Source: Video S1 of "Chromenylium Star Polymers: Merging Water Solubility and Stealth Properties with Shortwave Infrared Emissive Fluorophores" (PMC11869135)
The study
The authors make SWIR-emitting dyes with a chromenylium heptamethine fluorophore at the core and several poly(2-methyl-2-oazoline) polymer arms attached, and test their behaviour in water, in protein solutions and in live mice. The five-arm version is called CStar30.

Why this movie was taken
It is the single-colour imaging of CStar30 given into the tail vein of a mouse under anaesthesia. The dose in the matching figure is 30 nmol in 200 µL sterile water. There is one greyscale panel, the whole animal with its tail to the right; brighter means more SWIR fluorescence from the dye. An InGaAs camera was used with 974 nm excitation and a 1100 nm long-pass filter; the figure gives 100 frames per second. No clock or scale bar is printed in the frames seen. The file has 3988 frames but only about 484 distinct ones, so many are repeats, and the real time per file frame is not known.

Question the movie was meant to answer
Where in the body does the dye signal appear after intravenous injection, and how does its distribution change over the recording?

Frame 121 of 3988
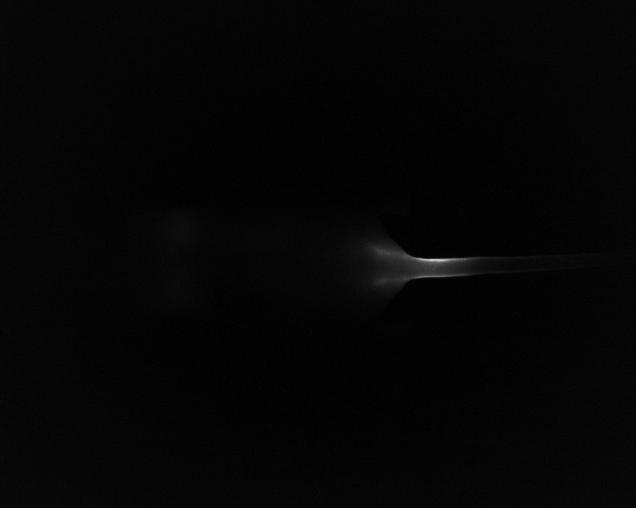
This is a mouse's circulation receiving a dye that starts on the venous side. Blood from the lateral tail veins normally drains through the pelvic veins and the inferior vena cava to the right heart, then crosses the lung capillaries to the left heart, which pumps it to all organs. CStar30 carries a fluorophore shielded by five hydrophilic polymer arms, so the movie asks where such a molecule goes: whether it stays in the vessels, is taken up by liver, or is filtered by the kidneys into the bladder. Brightness reports dye reaching the camera through tissue, so deep vessels look weaker and blurred.

The dye enters the tail near frame 30 and is still concentrated near the injection route. The tail base is brightest, and two bright tracks along its sides diverge into the pelvis, fitting the paired lateral tail veins draining inward. The tail farther out is dimmer. A faint streak then runs forward from the pelvis to one side of the midline, before anything lights in the chest; its course and timing fit the inferior vena cava. Two faint, side-by-side patches follow in the front part of the trunk from about frame 100. Their pairing and their place after the streak suggest lungs on the first pass. The rest of the abdomen is nearly dark, so no abdominal organ is clearly filled yet.

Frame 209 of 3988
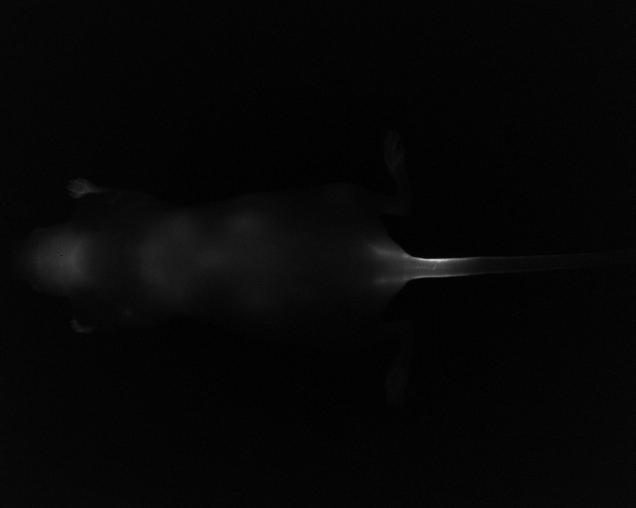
The dye has now crossed the lungs and is being pumped through the systemic arteries. The order of arrival strengthens the first-pass lung reading: the paired chest patches brightened first, while the rest of the trunk stayed dark. The head and forepaws then lit up, and the hind paws followed more faintly. This fits blood leaving the left heart, with the head and forelimbs on short arterial routes and the hind feet farther down the aorta. The head is now the brightest region away from the tail, probably because it is richly perfused and some vessels lie under thin tissue; this does not show that dye has entered the brain.

The chest pair has blended into a broader glow, as expected once a lung bolus gives way to blood-pool signal, perhaps with liver behind it. A separate patch farther back on one side could be kidney or spleen. The tail base remains bright, so dye is probably still draining from there.

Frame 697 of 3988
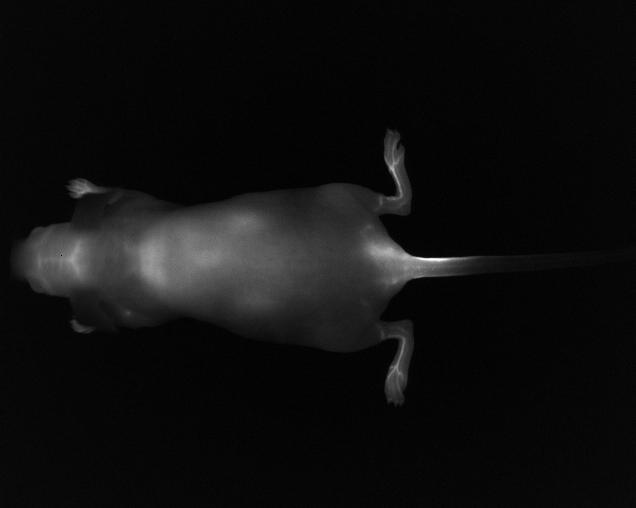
The injected dye is becoming a blood pool throughout the body. Trunk, head and limbs all brighten together, and the hind legs now show branching lines running into the paws, which are probably superficial vessels. The signal has not faded after the first pass, so dye is probably still entering from the bright tail base while recirculating blood mixes it. Signal that stays in lines fits dye largely held inside vessels, though leakage cannot be excluded.

The head shows a midline line meeting a crosswise line at its back, a layout that fits the superior sagittal and transverse venous sinuses and suggests a view from the back.

The earlier flank patch now has a fainter partner on the opposite side, favouring kidneys over spleen. Perfusion alone could light them, so this does not show filtration. A band behind the shoulders sharpened early, probably heart and lung blood, and the glow behind it may include liver. No bladder signal stands out, but from this side it could be hidden.

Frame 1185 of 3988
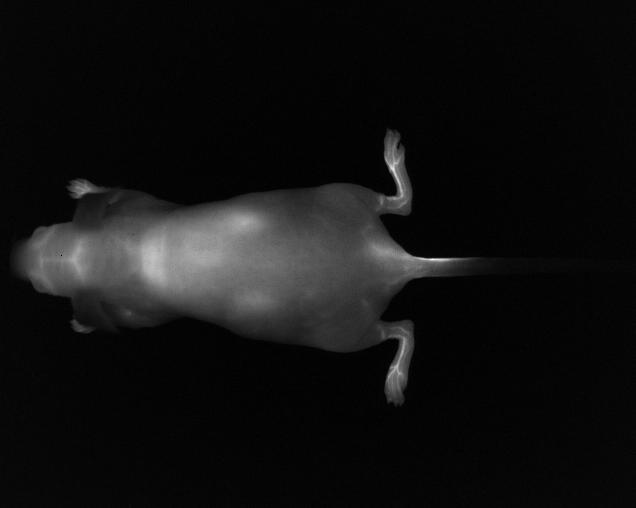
The tail is emptying its store of dye into the general circulation, and the arterial supply is levelling off while slower tissues keep filling. The tail base loses about a fifth of its signal and the outer tail fades almost to background. The head stops brightening near frame 900, and the forepaw then dims slightly, whereas the hind back, hips and hind paws still climb steadily. Early-filling regions probably received concentrated dye straight from the tail; as that input weakens, blood mixes and the later regions catch up.

The flank patches gain strongly: between breaths the right rises by over 40% and the left by about half, against roughly a quarter for the band behind the shoulders. The right patch now rivals that band, and its partner is better defined. In a back view with the head to the left, the stronger patch lies on the animal's right and slightly farther forward, as the right kidney normally does in mice; unless the image is mirrored, this argues further against spleen. Because the hind back also gains about 40%, high renal blood flow and general filling could explain much of this, with some build-up possible. No bladder signal stands out.

The vessel lines in the head and hind paws persist, so much of the dye is probably still in the blood.

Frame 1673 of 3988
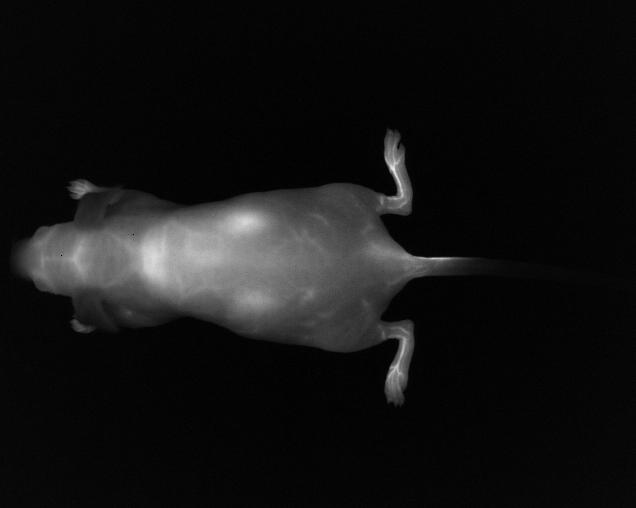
The skin of the back and flanks is now filling with dyed blood, later than the head and paws. Fine branching lines emerge gradually across the hind back and both flanks, with fainter ones behind the shoulders, over areas that looked smooth before. Deep vessels would blur through tissue, so these are probably cutaneous or subcutaneous vessels. Their delay fits slow skin flow under anaesthesia, perhaps including late venous filling. A small knotted spot behind the left flank patch could be a vessel junction, though gut or another shallow organ is possible. Lines this crisp again suggest that much CStar30 remains in vessels.

Both flank patches keep gaining, by about 25% on the right and 30% on the left, and the right now matches or exceeds the band behind the shoulders. The head gains only about 4%, the band about 13% and the skin of the hind back just under a fifth, so rising blood level alone explains the flanks poorly. This strengthens renal build-up without proving filtration. No bladder signal stands out. The tail-base patch weakens further, so the supply still entering from there is probably declining. The mouse breathes regularly throughout, and successive breaths become more widely spaced, as would fit deepening anaesthesia if the file frames are evenly timed.

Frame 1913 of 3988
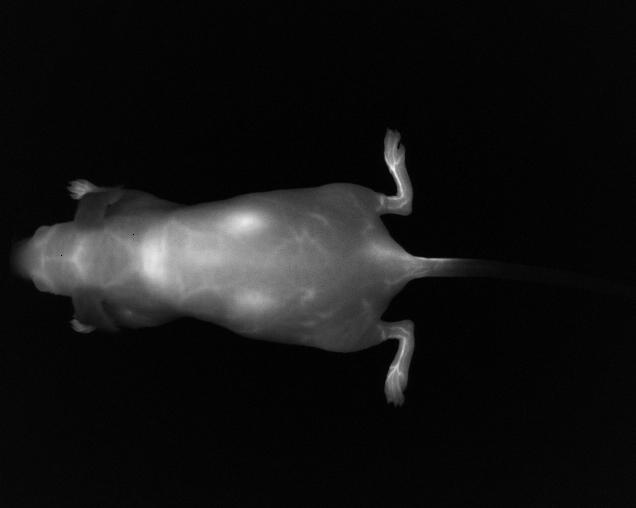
The tail delivers a late slug of stored dye. With one breath near frame 1740, the right side of the pelvic inflow brightens by about a fifth, then slowly fades but stays above its starting level. The bright edge of the tail beyond it drops by a similar fraction over the same stretch, so dye lodged in the right lateral tail vein probably moved inward. What freed it, a small tail movement or the breath itself, is a guess.

The skin circulation is still filling. Vessels over the hind back, flanks and rump sharpen gradually, including a curved line beside the tail base. The knotted spot behind the left kidney patch now looks more branched, and a similar branching cluster lies roughly opposite it on the right. That near-symmetry favours cutaneous vessel junctions over gut. Contrast that improves rather than blurs argues against heavy leakage of CStar30 into skin so far, although slow leakage would be hard to see. The outer tail is faintly visible farther along, perhaps because recirculating arterial blood is bringing dye back to it.

Between breaths both presumed kidneys still gain about 10%, against 5 to 6% for the skin of the hind back and 2 to 4% for the head. That favours continued renal build-up, not filtration as such, and no bladder signal stands out.

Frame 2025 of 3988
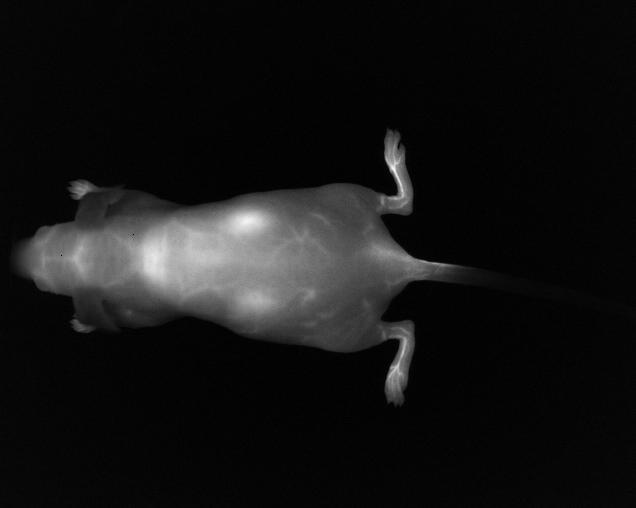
The dye distribution is holding nearly steady: CStar30 in the skin vessels, head and hind paws changes little, so new supply and losses from the blood are probably close to balanced over this short interval. The branching lines over the hind back stay crisp, with no growing haze around them, so the frames still give no sign of heavy leakage.

Both presumed kidneys shift slightly toward the tail and back while the skin vessels stay almost fixed. This fits deep organs pushed by the diaphragm during breathing, and it supports kidney over a skin source. Their small brightness changes do not clearly exceed this movement, so no further renal build-up can be claimed, and no bladder signal stands out.

The tail swings sideways while the trunk stays still, through slight muscle activity or outside handling. Because position affects lighting and focus, the earlier suggestion of arterial dye returning to the outer tail is weakened. A bright edge near the tail base persists, so some dye probably remains in a lateral tail vein.

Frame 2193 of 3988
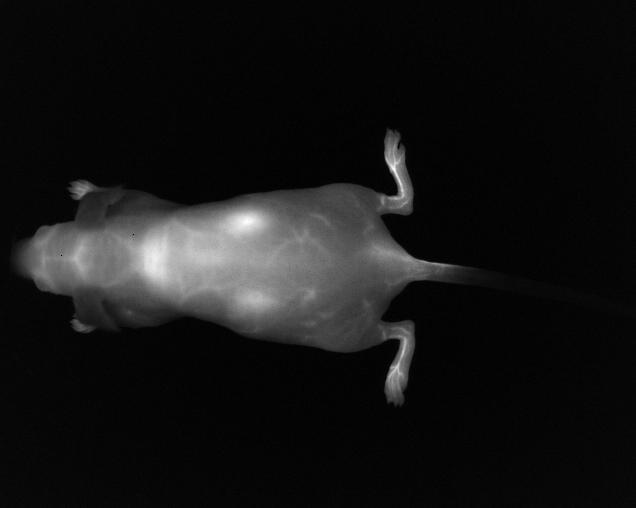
The mouse keeps breathing while CStar30 shifts only slowly. The presumed kidneys, displaced toward the tail in the previous frame, return toward the head, slip back briefly partway through the interval, and recover again. This reversal strengthens the earlier explanation: the diaphragm pushes the kidneys back on inspiration and releases them on expiration, whereas a lasting change in posture would not undo itself. The band behind the shoulders also changes texture in the displaced frames, losing some of its fine crosswise striping, so part of its signal probably comes from organs next to the diaphragm, such as lung, heart or the front of the liver.

The right kidney looks more compact and peaked now, partly because of the breathing position. Compared at rest before and after the breath, however, both kidneys gain about 5%, while the skin of the hind back gains 2 to 3% and the head about 1%. Slow renal build-up therefore still seems to be going on, though it is too small to judge in any one displaced frame. Vessels in the skin, head and hind paws stay crisp, consistent with dye still largely in the blood. No bladder signal stands out.

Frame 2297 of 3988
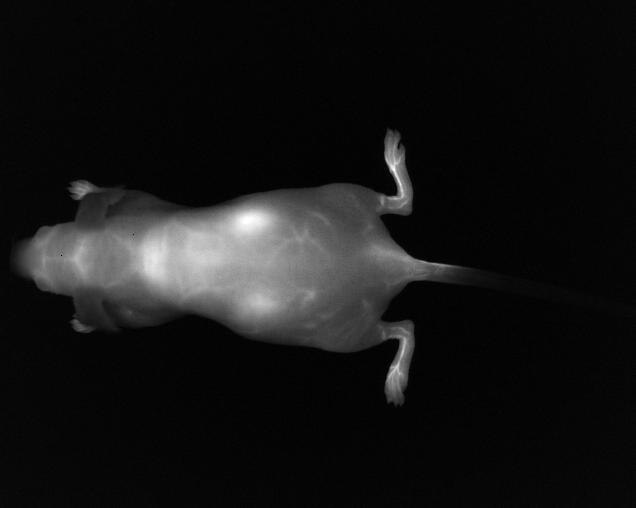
The mouse takes two breaths in this interval, one just after it begins and one at its end, while the distribution of CStar30 hardly changes. In each, both presumed kidneys slip abruptly toward the tail by about 1% of body length while the skin vessels behind them stay nearly fixed, then return within a small part of the breathing cycle. A quick stroke followed by a longer rest fits the diaphragm contracting under anaesthesia, and the two strokes are spaced like those before them.

The body wall at the waist also draws inward on both sides, by about 5% of its width in the second breath. A diaphragm pulling in a weakly braced chest wall could cause this, but the mechanism is a guess. The band behind the shoulders dims and softens as the region behind it brightens, probably because lung fills with air and liver is pushed backward. This is moved tissue, not dye transfer.

The right kidney's brighter, broader look is therefore not evidence of uptake, and its core is now reaching the top of the recorded range, so it can report little further gain. The left kidney at rest gains 3 to 4%, against about 2% for nearby skin. Skin and paw vessels remain crisp, and no bladder signal stands out.

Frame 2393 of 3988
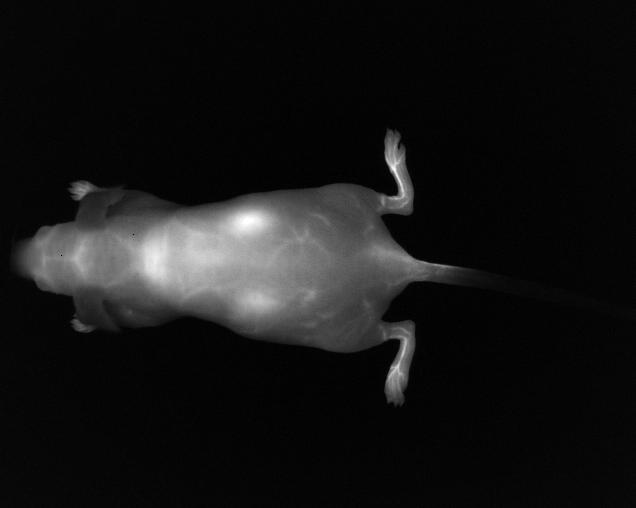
The mouse finishes one breath, is shifted bodily, and takes another breath by the end of the interval, while CStar30 stays distributed much as before. Both presumed kidneys slip back toward the head early on, the drawn-in waist fills out, and the band behind the shoulders regains its brightness and fine crosswise stripes. Their joint recovery fits the diaphragm relaxing: the lungs empty and the liver and kidneys return. The stripes may be shadows of ribs or the muscles between them over bright chest organs.

Midway, the whole animal then creeps toward its tail and holds there. This time the skin vessels of the hind back travel with the kidneys, the hind paws move about half as far and the head least, and the tail bends farther to the left. A displacement that fades toward the head fits a pull from the tail end, by handling or by the mouse's own muscles, and it is unlike a breath, which leaves the skin behind. The body snaps back just as the next breath arrives, and the kidneys are still returning from that stroke at the end.

The right kidney's changing breadth follows these movements, and the left kidney rises no faster than nearby skin, so further renal build-up cannot be claimed. Skin and paw vessels keep their shape, and no bladder signal stands out.

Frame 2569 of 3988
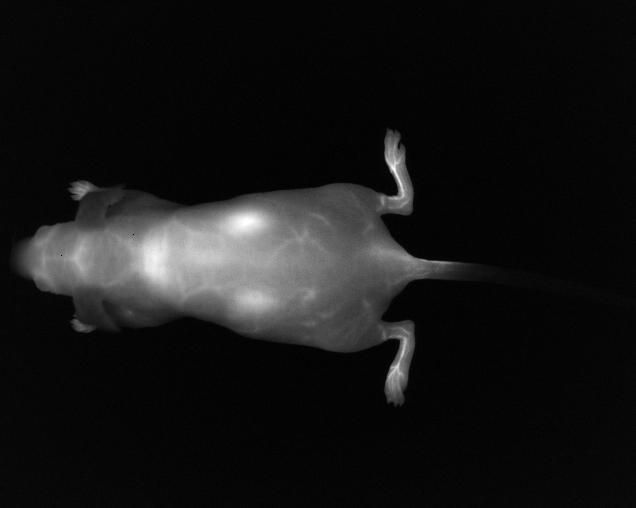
The mouse completes the breath under way at the previous frame, takes one more mid-interval, and is resting again at the end, while CStar30 in its body changes only slowly. Both presumed kidneys ease toward the head at first, slip tailward once by about 1% of body length as the waist draws in, and then return. The skin vessels over the hind back hardly move during that stroke, which again fits the diaphragm pushing deep organs.

Between breaths, the left kidney stands out only a little more by the end, a gain of about 2% that barely exceeds that of nearby skin. The right kidney's core is at the top of the recorded range and cannot add to this, so filtration remains unproven. No bladder signal stands out.

The branching vessels over the hind back, including the knot behind the left kidney, stay crisp but do not gain contrast, consistent with dye still held largely in blood. The tail drifts sideways while the trunk is still, so the altered bright edge near its base cannot be read confidently as further drainage.

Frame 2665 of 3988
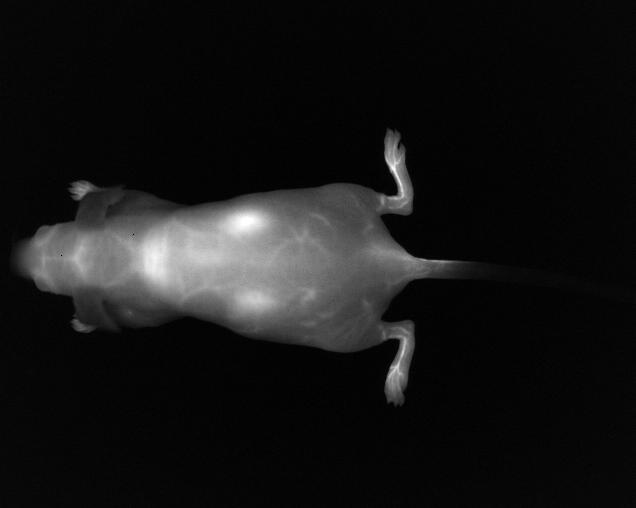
The mouse takes one breath soon after this interval opens and then rests to its end, while CStar30 keeps nearly the same distribution. Both presumed kidneys slip toward the tail, the waist narrows and the band behind the shoulders softens; all three recover quickly and hold, so the diaphragm is probably relaxed for most of the stretch. Frames at rest before and after this stroke allow a fair test of renal build-up. The left kidney gains about 1%, the same as the nearby skin, and the right kidney's core is already at the top of the recorded range. Any further accumulation relative to skin must be too slow to see here, and no bladder signal stands out.

The vessels over the hind back and in the hind paws keep their lines. This fits dye still held largely in blood, with little net gain or loss over this short stretch. The tail drifts slightly sideways again while the trunk is still, and the bright edge at its base changes little. Its small differences probably reflect the tail's new position rather than a fresh supply of dye.

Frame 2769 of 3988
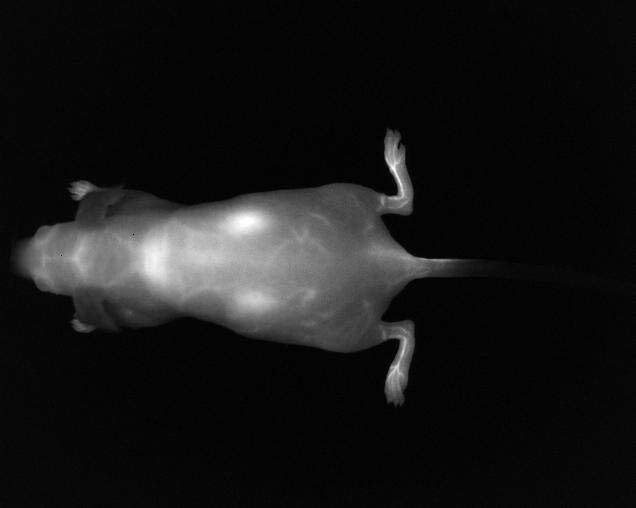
The mouse takes a breath at the start of this interval and then rests until its end, with CStar30 close to a steady distribution. Both presumed kidneys slip toward the tail, the waist narrows and the band behind the shoulders softens, and within a short time all are back at their resting positions. This is the same quick stroke and long relaxation as before, and its spacing from the previous breath is unchanged, so the anaesthetised breathing rhythm is regular.

Compared at rest, the left kidney gains between 1 and 2%, hardly more than the nearby skin. Renal build-up is therefore now too slow to separate from the body-wide drift over so short a stretch, although slow uptake could be masked if clearance offsets it. No bladder signal stands out.

The vessels over the hind back, the knot behind the left kidney and the lines in the hind paws persist, again consistent with dye largely held in blood.

The tail swings sideways and partly returns while the trunk is at rest. The outer tail looks dimmer in its new position, which may reflect lighting as much as dye loss, so it does not show further drainage.

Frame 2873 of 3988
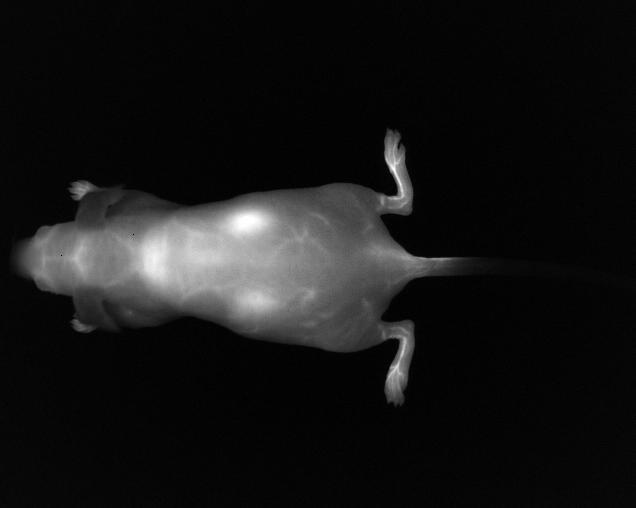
The mouse takes two breaths in this interval, one near its start and one near its end, while CStar30 keeps nearly the same distribution. In each, both presumed kidneys slip toward the tail and the waist narrows while the skin vessels over the hind back stay nearly fixed. The band behind the shoulders softens and loses its crosswise stripes, and the midtrunk behind it looks smoother and brighter. This repeats the earlier pattern and fits the diaphragm contracting and pushing liver and kidneys backward. The second stroke is already relaxing at the end: the waist has nearly refilled, while the kidneys lag a little before reaching rest. The right kidney's broader look now is therefore movement, not uptake.

During the rest between these breaths, the left kidney gains only 1 to 2%, in step with nearby skin, and the right kidney's core is at the top of the recorded range. Further renal build-up is therefore not separable here. The skin and hind-paw vessels stay crisp, consistent with dye still largely in blood, and no bladder signal stands out. The tail drifts slightly, so small changes in its brightness say little about drainage.

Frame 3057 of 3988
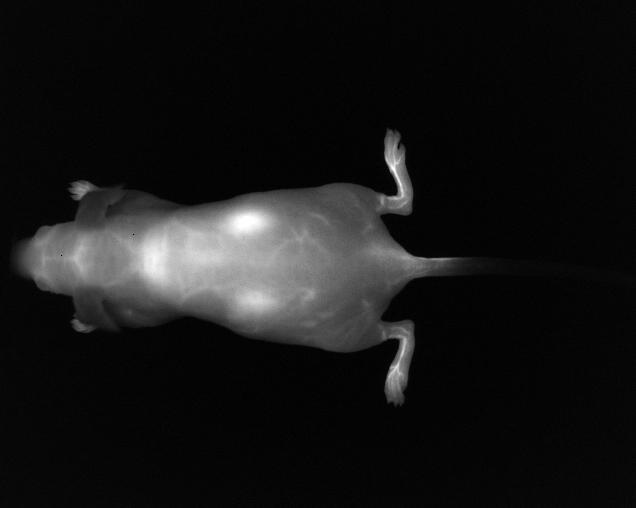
The mouse comes out of the breath seen in the previous frame, takes one full breath midway and another just before the end, and CStar30 stays distributed almost as before. With each stroke both presumed kidneys slip toward the tail by about 1% of body length and return, while the skin vessels over the hind back hold their places. The last stroke is still relaxing at the end, so start and end show much the same phase of breathing. The even spacing of these strokes fits a regular diaphragm rhythm rather than scattered breaths.

Between breaths the left kidney gains about 2%, the same as nearby skin, so its slightly more distinct look is not good evidence of renal build-up. The right kidney cannot show more, because its core is at the top of the recorded range, and no bladder signal stands out.

The branching skin vessels and the lines in the hind paws persist, so the frames still favour much of the dye remaining in blood. The tail swings sideways and back while the hindquarters stay still, so changes along its bright edge cannot be read as further drainage.

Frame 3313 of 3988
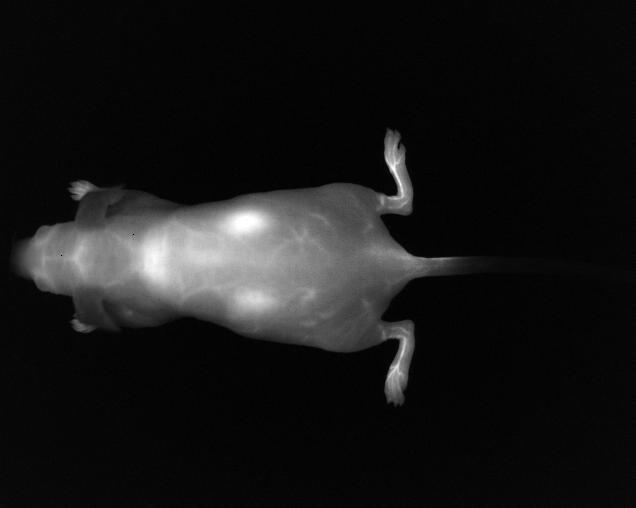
The mouse finishes the breath under way at the previous frame, then takes two complete breaths before resting at the end, while CStar30 keeps nearly the same distribution. Both presumed kidneys first settle toward the head, then slip toward the tail and return twice. In each slip the waist draws in and the band behind the shoulders softens, and both recover with the kidneys. These strokes are evenly spaced and alike in size, which fits a steady diaphragm rhythm pushing liver and kidneys backward and releasing them.

The rest positions between and after these breaths allow a fair comparison. The left kidney gains about 2%, matched by the skin of the hind back, so its more compact look now reflects position and the general slow rise rather than renal build-up of its own. The right kidney's saturated core cannot report further gain. No bladder signal stands out.

Vessels over the hind back and in the hind paws stay crisp, consistent with much of the dye remaining in blood. The tail again moves slightly, so its bright edge is no guide to drainage.

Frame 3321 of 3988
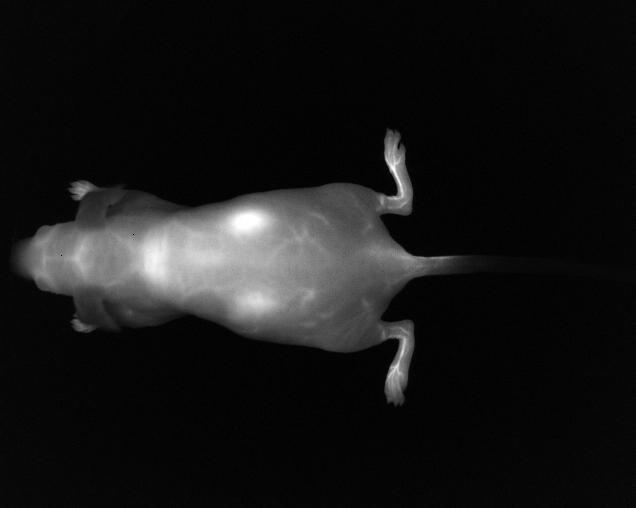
The mouse is starting another breath, while CStar30 keeps the same distribution. The waist draws in slightly and about equally on both sides, and the band behind the shoulders loses a little of its crosswise detail. The presumed kidneys have already slipped toward the tail by about half the distance of an ordinary breath, and the vessels over the hind back hold their places. Chest wall and kidneys therefore move together, which fits the rising part of a diaphragm stroke. The interval since the previous breath is also the usual one, which makes a stray body-wall movement less likely.

The right kidney looks somewhat broader and brighter, but its change coincides with this movement. Earlier breaths produced the same look and then undid it, so displaced or reshaped overlying tissue explains it better than sudden renal uptake. The skin and hind-paw vessels stay crisp, and no bladder signal stands out.

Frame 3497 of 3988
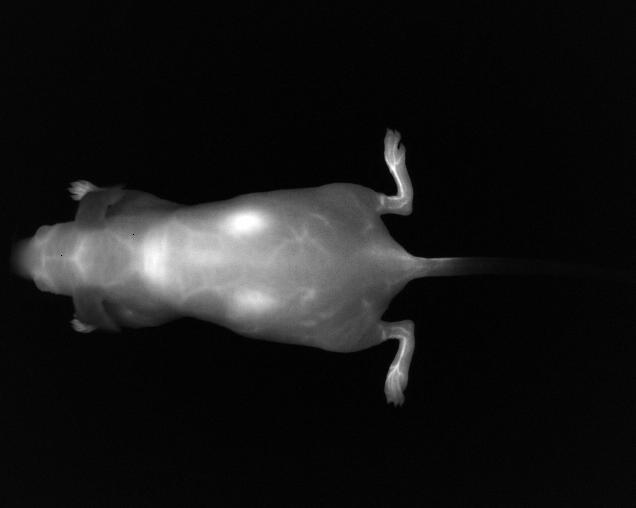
The mouse finishes the breath that had just begun and takes another short one before resting again, while CStar30 stays distributed much as before. The waist soon refills and the band behind the shoulders regains its crosswise detail, supporting the earlier diaphragm-stroke reading. Near mid-interval the waist narrows again, the band softens and the right kidney broadens and shifts slightly toward the tail. All of this then reverses and holds. The spacing between these breaths matches that of the earlier ones, so the frames give no sign that anaesthesia has become lighter.

With the organs resettled, the left kidney is up about 2%, in step with nearby skin, so neither this nor the right kidney's broader look at the start shows renal build-up of its own. A darker rounded area in front of the left kidney is well outlined at rest, and softens and then recovers with each breath. It is possibly a less dye-filled organ such as stomach, moving with the diaphragm. Skin and hind-paw vessels remain crisp, consistent with dye largely in blood, and no bladder signal stands out. The tail base shifts slightly, so its altered bright edge does not establish drainage.

